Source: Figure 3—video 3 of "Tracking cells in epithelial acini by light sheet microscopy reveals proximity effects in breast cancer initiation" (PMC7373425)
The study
The authors grow acini (small hollow balls of epithelium) in 3D Matrigel from primary mouse mammary cells, switch on oncogenes in only some of the cells, and follow single cells by inverted light-sheet microscopy for up to four days.

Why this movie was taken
It is one of three example recordings of induced acini. The cells come from TetO-MYC/TetO-Neu mice that also carry H2B-mCherry. A lentivirus delivered rtTA together with H2B-GFP to some cells; with doxycycline, only those cells can express MYC and Neu. Magenta: H2B-mCherry, nuclei of all cells. Green: H2B-GFP, nuclei of virus-transduced cells. Single panel, two-colour 3D projection of one acinus. Stacks were taken every 10 min with 1 µm z-spacing, starting 24 h after doxycycline was added. The printed clock runs from 0:00:00 to 74:50:00 (read as h:min:s); the caption says 72 h. Scale bar 20 µm.

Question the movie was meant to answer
What happens over about three days to the transduced cells, in number, position and division, and to the acinus around them?

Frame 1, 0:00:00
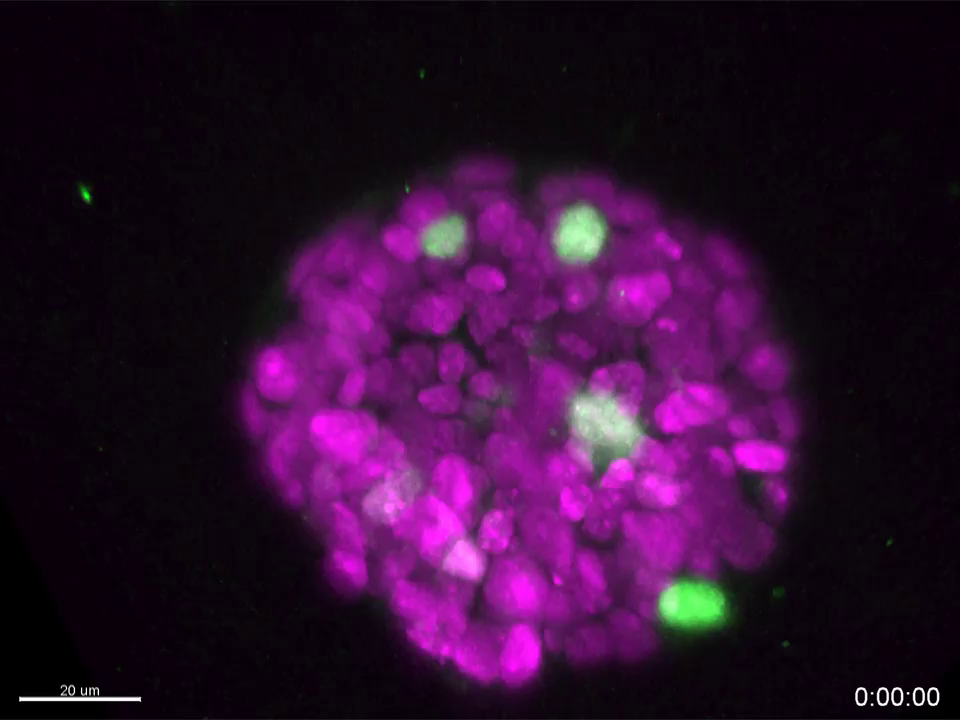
This acinus is a ball of mammary epithelium, which in culture normally polarises its cells with their bases on the Matrigel and their apical faces toward a central lumen. Adhesion to matrix and neighbours usually restrains division and favours survival, and cells that lose matrix contact often die. The experiment tests that order by switching on oncogenes in a few cells among normal neighbours. In transduced cells, doxycycline lets rtTA drive MYC, which promotes growth and cell-cycle entry, and Neu (ErbB2), a receptor kinase that signals through the MAPK and PI3K pathways. H2B-GFP marks rtTA delivery; it does not measure oncogene level.

After 24 h of doxycycline, the acinus is still a compact, rounded epithelium about 90 µm across, its H2B-mCherry nuclei closely packed. Six nuclei are readily seen with H2B-GFP, four clearly and two faintly, a range that probably reflects different viral insertions or copy number. At least two much fainter ones also stand above the background, so six is a minimum. They lie apart from one another, one at the outer margin, so no clear transduced cluster has formed. Most look rounded or oval without obvious mitotic figures; the irregular one near the middle may be two overlapping nuclei. The dimmer centre could overlie a lumen, but a projection cannot establish that or the depth of each cell.

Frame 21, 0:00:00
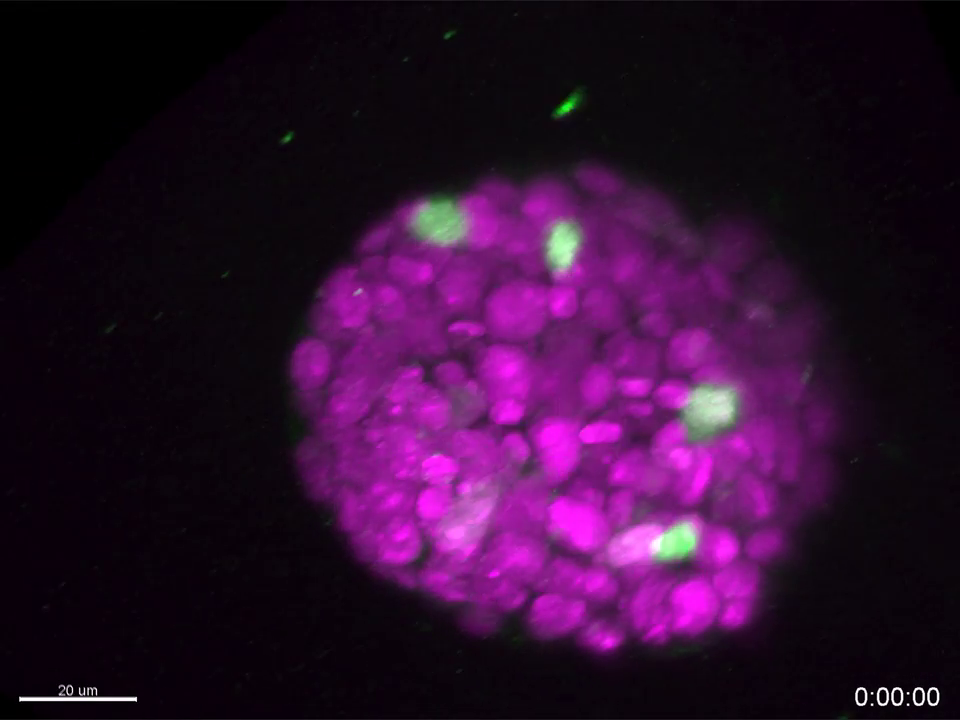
The acinus has not aged over this interval. The clock stays at 0:00:00 while the reconstruction is turned, and nuclei and surrounding matrix shift together, so none of this is migration, division or cell loss.

The second angle shows a roughly spheroidal epithelium, about 90 by 80 µm, still densely packed with H2B-mCherry nuclei. The transduced cells remain a sparse minority. The brightest one, which sat at the outer margin, swings across the face of the ball as the view turns, as expected for a cell in or on the outer layer. Its apparent contact with a fainter transduced nucleus is therefore probably just overlap along the line of sight, not a new pair or daughters.

The irregular H2B-GFP signal now looks more like one compact nucleus crossed by untransduced neighbours, which weakens my two-nucleus suggestion. The dim centre also does not persist, so it gives little support for a lumen.

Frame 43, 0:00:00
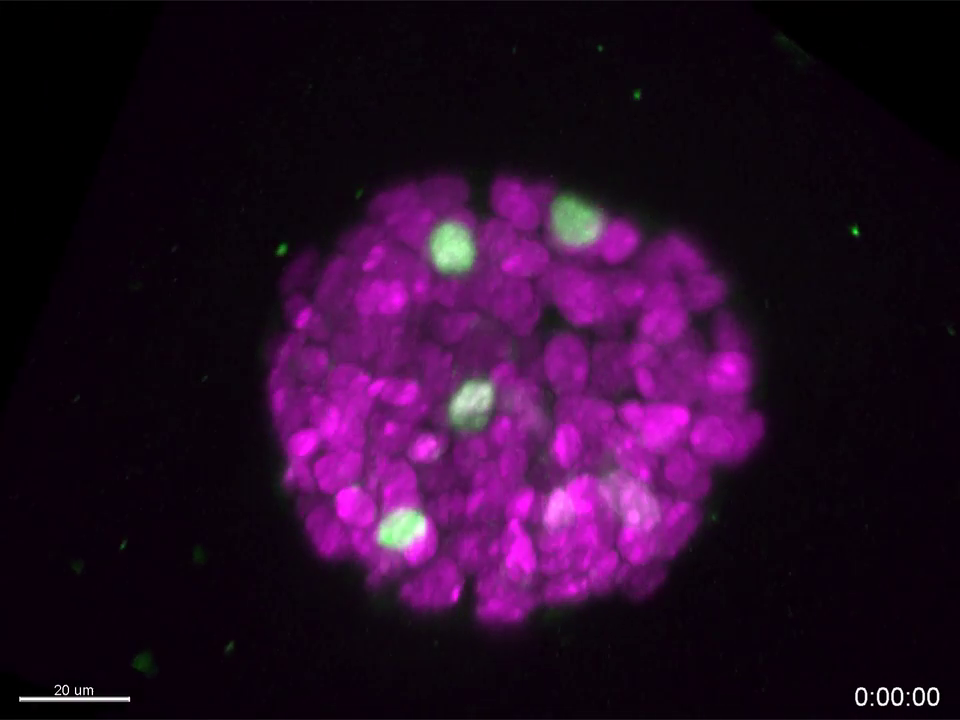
The acinus is still at its starting point, 24 h into doxycycline. The clock has not advanced and the reconstruction is still being turned, so no cell has moved, divided or died.

The new angles show that the transduced cells are scattered through the epithelium as separate individuals. The brightest H2B-GFP nucleus pulls well clear of the fainter one it seemed to touch. They first sweep in opposite directions, as cells on opposite sides of the ball would, which confirms they are not a daughter pair. Two transduced nuclei near one end also cross and separate, and the two faint ones overlap only briefly. The irregular nucleus now looks like a single smooth oval, settling my earlier doubt.

At least six isolated transduced cells among many untransduced neighbours is therefore the baseline against which any later clones should be judged. Seen from this side the acinus is smaller, about 84 by 76 µm, so it is not a perfect sphere; its interior looks dimmer again from some angles, so a lumen remains possible but unproven.

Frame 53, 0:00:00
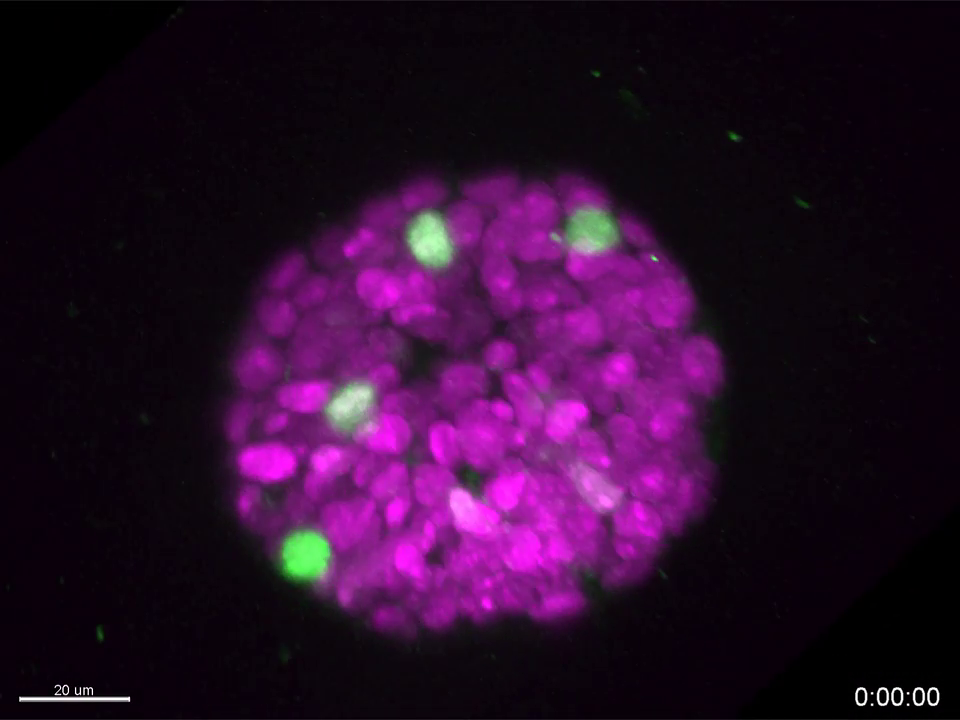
The acinus is still at its starting point: the clock has not advanced and the view is only turning, so these shifts reveal architecture, not behaviour. The same six transduced cells, four clear and two faint, remain single and dispersed among untransduced neighbours, and none shows a convincing mitotic figure.

The brightest H2B-GFP cell comes back to the outer edge as a smooth, round nucleus, which supports its place in or on the outer layer. With no neighbours behind it, it shows almost no H2B-mCherry. Much of the mCherry that seemed to belong to it therefore came from overlapping cells, and its own is either weak or swamped by GFP. Its apparent brightening is this loss of overlap, not new expression.

Small dark gaps open and close between nuclei as the angle changes. They are probably cytoplasm or intercellular space, which nuclear labels leave unmarked, so a single central lumen remains unproven.

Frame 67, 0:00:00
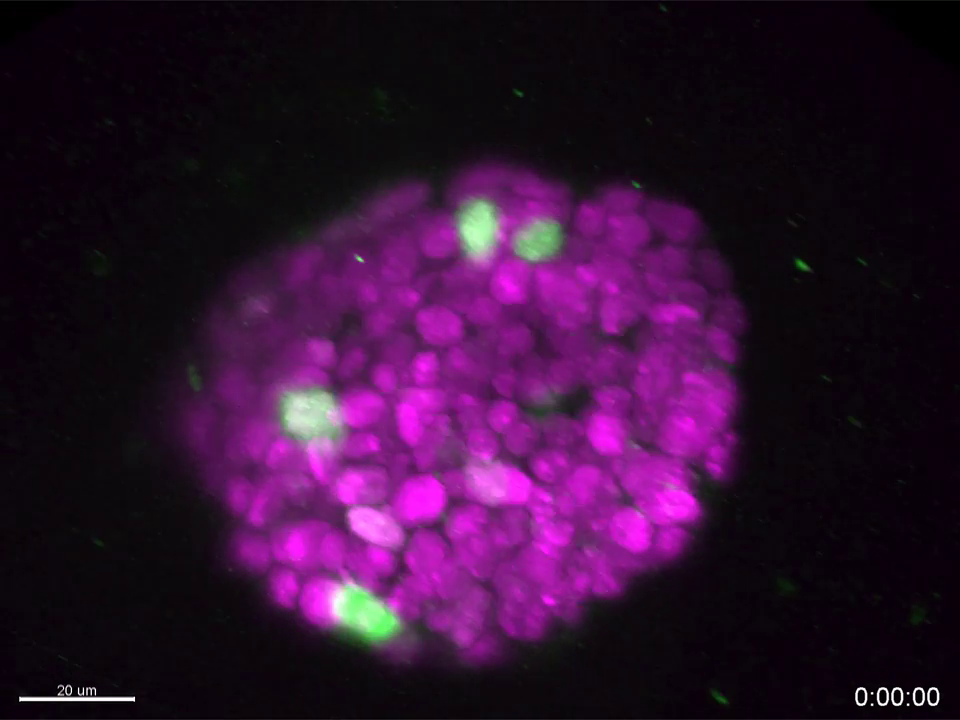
The acinus is still at its 24 h starting point. The clock has not moved and the view is turning, so there is no migration, division or death to report. The two transduced cells near one pole now look almost adjacent, but they were well separated a moment ago at this same timepoint, so they are not newborn daughters.

The brightest H2B-GFP nucleus looked round at the margin and now appears as an oval lying along the surface. I called it a smooth, round nucleus, but it is probably elongated or flattened, as would suit a cell spread along the outer layer, although blur along the imaging axis could exaggerate this. It briefly whitens as an untransduced neighbour passes through the line of sight, then the two separate, again showing overlap rather than a change in expression.

The acinus spans nearly 100 µm from this side, so it is less regular than my 90 by 80 µm suggested. It has not grown.

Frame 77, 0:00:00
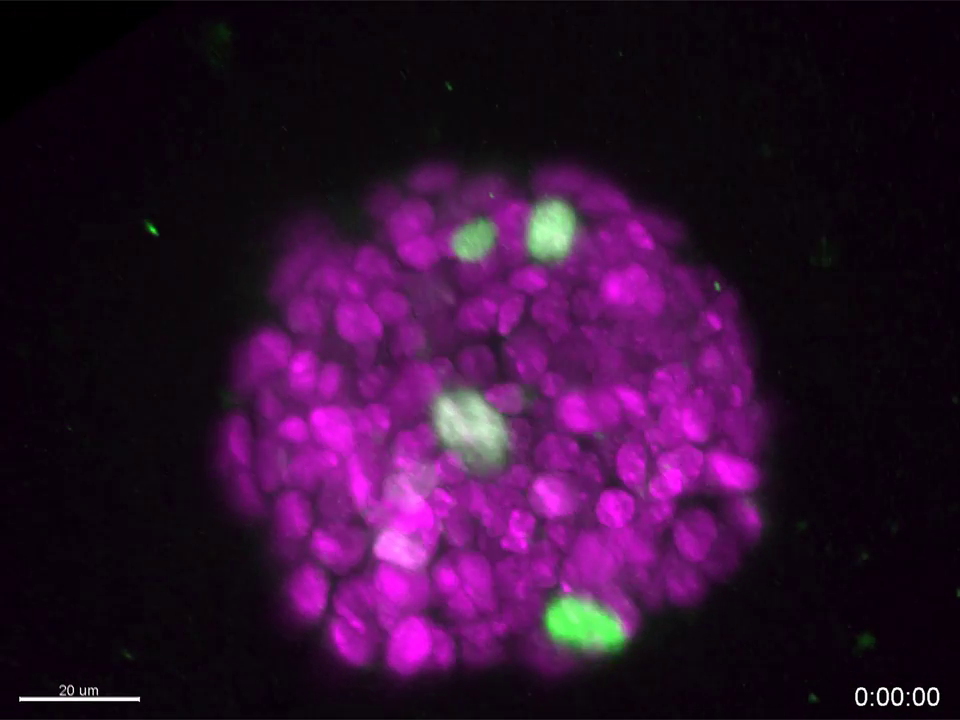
The acinus is still at its 24 h starting point: the clock has not advanced and only the viewpoint turns, so no cell has migrated, divided or died. The two transduced cells near one pole overlap and then reappear with their sides exchanged, so they lie at different depths and are not touching. The two faint ones draw closer only by alignment. All six remain single.

The transduced cell now near the middle of the ball has a large nucleus, roughly 12 by 15 µm, against about 7 to 9 µm for many neighbours. It stays whole as the view turns, which supports one nucleus, but its mottled signal makes my "smooth oval" too simple. MYC-driven growth or replicated DNA could enlarge it, though blur or overlapping neighbours could too, and the other transduced nuclei are not all enlarged. The mottling may be chromatin texture; I see no clear mitotic figure.

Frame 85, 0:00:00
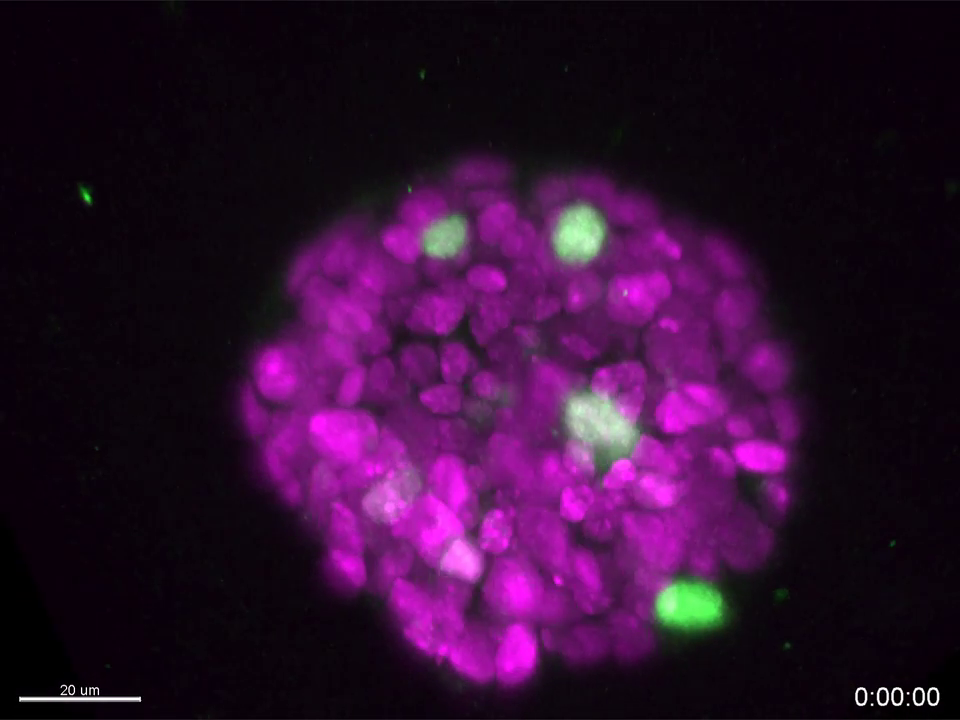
The acinus is still at its 24 h starting point: the clock has not advanced and the view is turning, so no cell has migrated, divided or died. The same six transduced cells remain single. The pair near one pole separates again by moving in opposite directions, and the two faint cells also shift in opposite directions, as cells at different depths would, so neither pair behaves like touching daughters.

I placed the large-nucleus cell near the middle of the ball, but that was only its projected position. It sweeps about 20 µm across the face, farther than any other transduced cell, so it lies well away from the turning axis, probably toward the outer layer. Its lower edge now looks ragged where untransduced nuclei overlap it, which favours overlap over a mitotic figure.

The brightest cell now protrudes past its neighbours at the margin, further evidence that it sits on the matrix-facing side. Nothing yet bears on how oncogene expression affects either cell.

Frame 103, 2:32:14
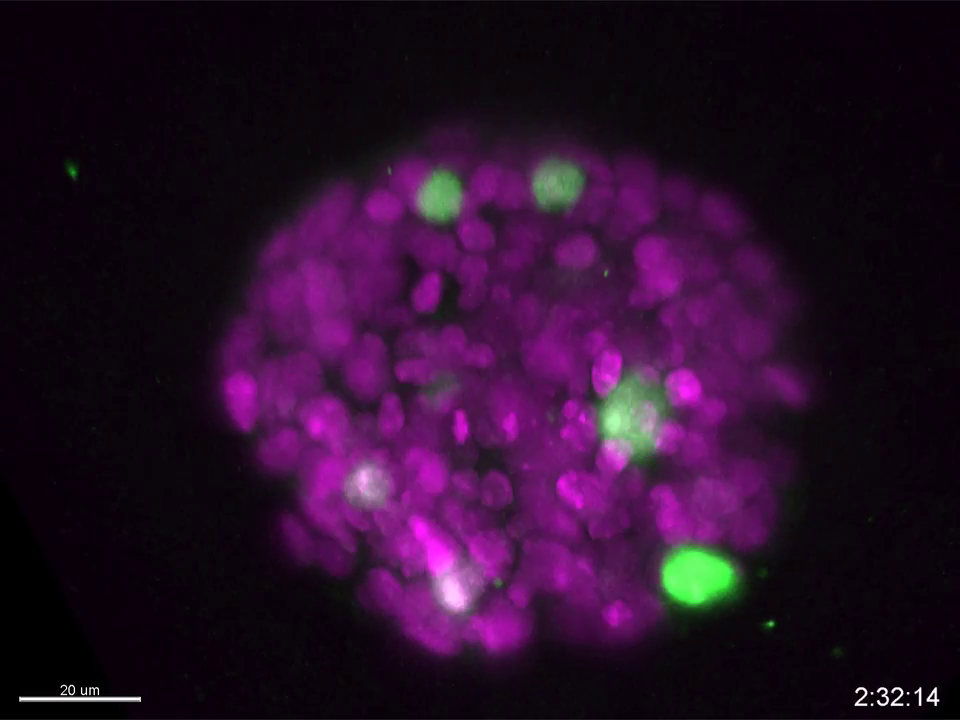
The acinus is now living through real time, and its epithelium is already fluid: cells change neighbours over two and a half hours. The transduced cells move a few micrometres in different directions, which drift of the whole ball cannot fully explain. Small untransduced nuclei shift around the large transduced nucleus, so cells probably slide past one another while the epithelium stays cohesive. The ball also becomes rounder, its short width rising from about 77 to 85 µm; for a ball that is not quite spherical, slight turning is a likelier cause than growth in so short a time.

No transduced cell has clearly divided or disappeared. The brightest one briefly looks taller at about 0:48, then returns to an oval. It probably tumbled or deformed at the surface; it now looks larger and brighter, which could be a broader face, growth or H2B-GFP accumulation.

Near the middle, two narrow, parallel H2B-mCherry plates about 8 µm apart have newly appeared, probably anaphase in an untransduced cell. If so, normal neighbours are still cycling. A very faint H2B-GFP nucleus near the middle stays visible throughout; it was already there at 0:00, so it is not a new cell.

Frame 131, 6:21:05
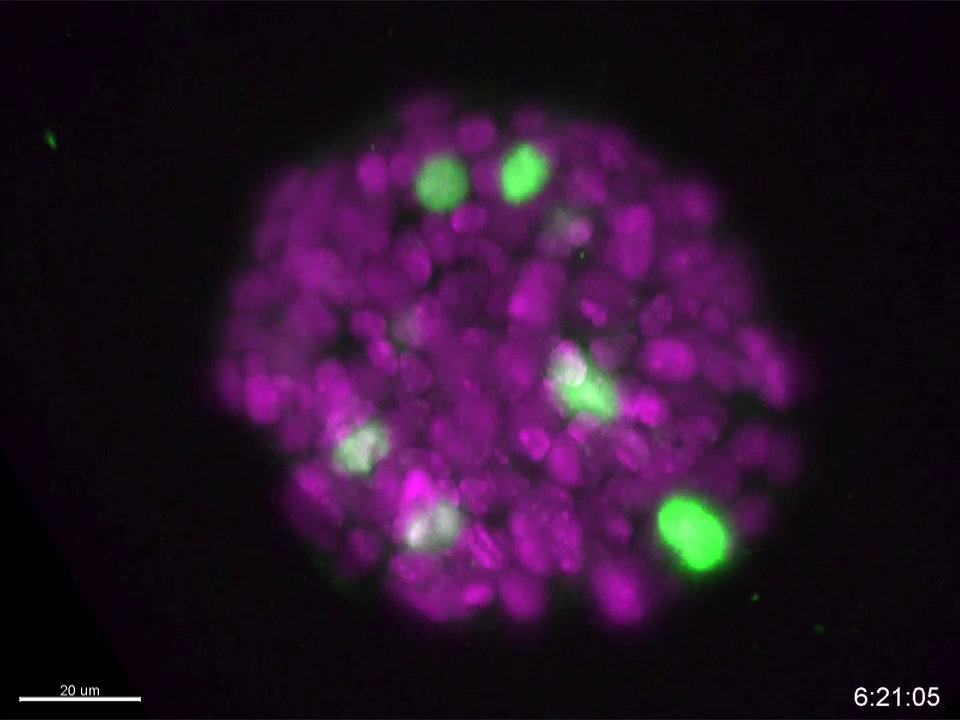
The epithelium keeps rearranging, but the transduced cells still show no clear division or loss more than 30 h after doxycycline. Each moves differently even after allowing for drift of the ball: the two near one pole close from about 20 to 14 µm apart, mostly in the last 50 minutes. Turning of the ball could contribute, so this is not proof of attraction.

The large transduced nucleus, broad and mottled until about 5 h, becomes a brighter, sharper oval of roughly 13 by 8 µm. It has probably moved or reoriented into clearer view, so blur and overlap may explain much of the enlargement I reported. One nucleus of the polar pair also sharpens and brightens; premitotic chromatin condensation is possible for either. The brightest surface nucleus reorients repeatedly without splitting, while its outline broadens from about 12 by 9 µm at the start to about 15 by 11 µm.

About eight H2B-GFP nuclei can now be seen, but the two very faint ones were detectable within the first two hours. They have become easier to see, through emergence from depth or reporter accumulation; no parent divided to make them. The possible anaphase plates are no longer recognisable, which fits completed division but does not prove it.

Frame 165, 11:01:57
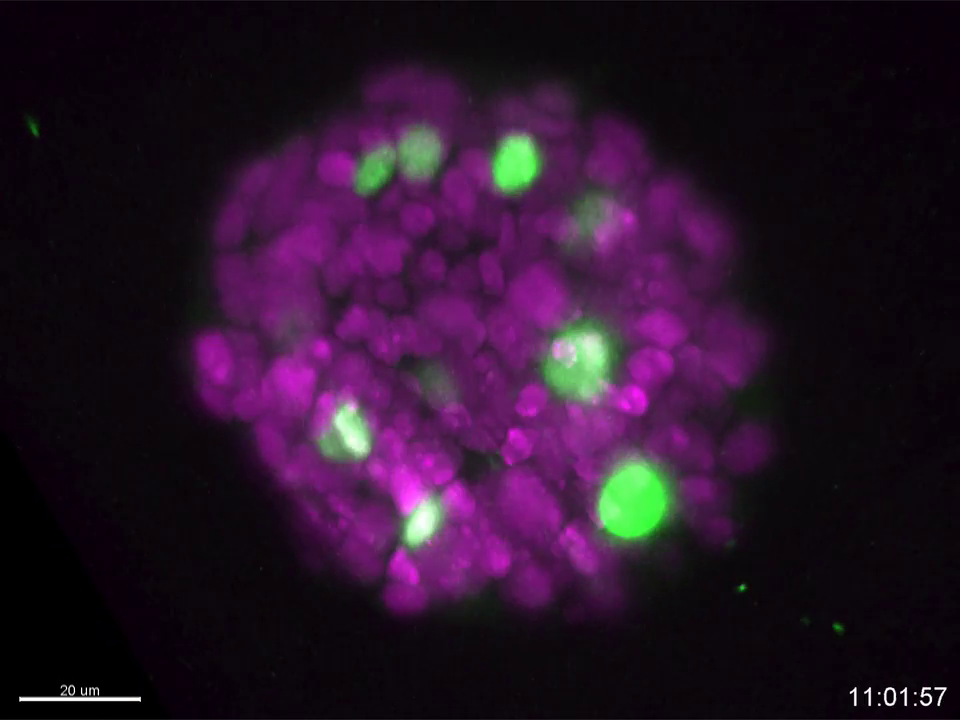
The first clear division of a transduced cell takes place, about 32 h into doxycycline. One nucleus of the polar pair stays single and round through 7:44; at 8:05 its outline turns ragged and its H2B-GFP clumped, probably condensing chromosomes, and at 8:15 two compact, bright H2B-GFP bodies lie about 6.5 µm apart in its place. They lengthen and dim over the next half hour as their chromatin spreads out, and are about 8 µm apart by 11:02, so both daughters survive so far and stay as neighbours. MYC and Neu could have promoted this cycle, but untransduced cells may be cycling too, so one division proves little. The other polar cell stays separate; their earlier approach did not continue.

The brightest cell shifts several micrometres beyond the acinus's drift and now presents a smooth, round nucleus, about 13 by 15 µm and larger than in the first hours. Reorientation is likelier than mitosis without visible chromatin condensation. Another transduced nucleus narrows and brightens for over two hours, long for metaphase, so edge-on turning or compaction is more plausible.

The large nucleus broadens again to about 11 µm, so blur alone may not explain its enlargement. The acinus stays about 95 µm wide.

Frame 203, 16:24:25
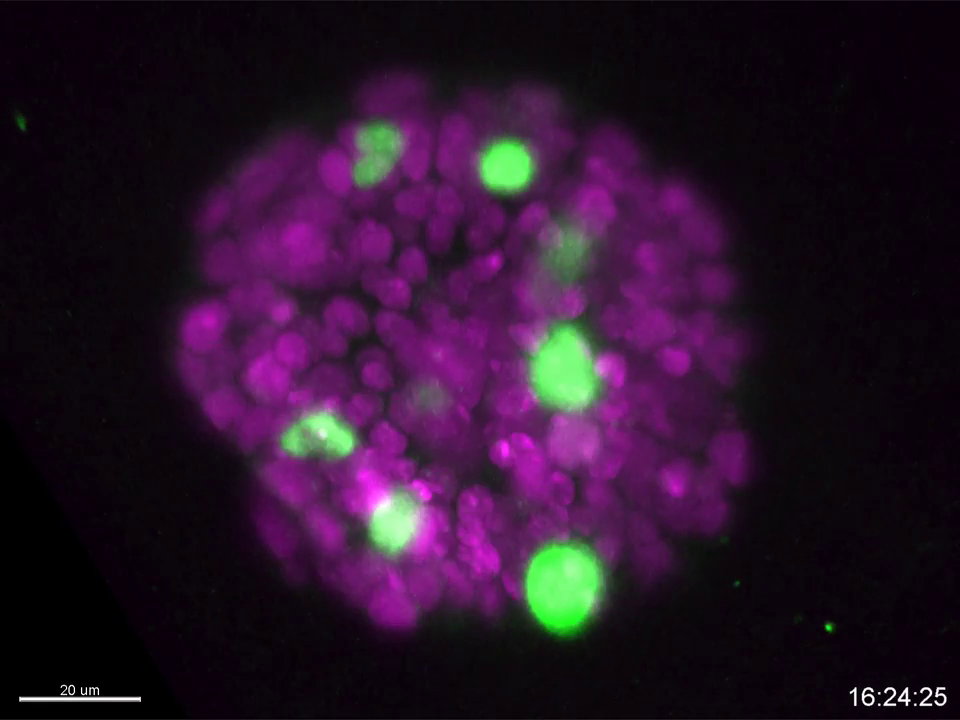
The brightest transduced cell is now migrating along the acinus surface, while its transduced relatives barely shift. It travels roughly 15 µm beyond the ball's drift, mostly after 14:20, at about 5 to 7 µm per hour. The other marked cells do not follow, so whole-ball rotation is unlikely. Its nucleus bends into a waisted bean at 15:32, then is round again at 16:24 without splitting, which suggests squeezing or tumbling rather than division. Neu signalling can promote motility in other systems, but untransduced cells also move here.

The two daughters survive and remain paired more than seven hours after division; they overlap and their axis turns, as sliding neighbours would. The formerly mottled large nucleus clears into an even oval, about 11 by 14 µm, which strengthens real enlargement. The nucleus that stayed narrow and bright broadens while remaining single, so metaphase is ruled out. Another lengthens to about 12 µm with two lobes, but bending or overlap could explain it. The acinus stays about 95 µm wide.

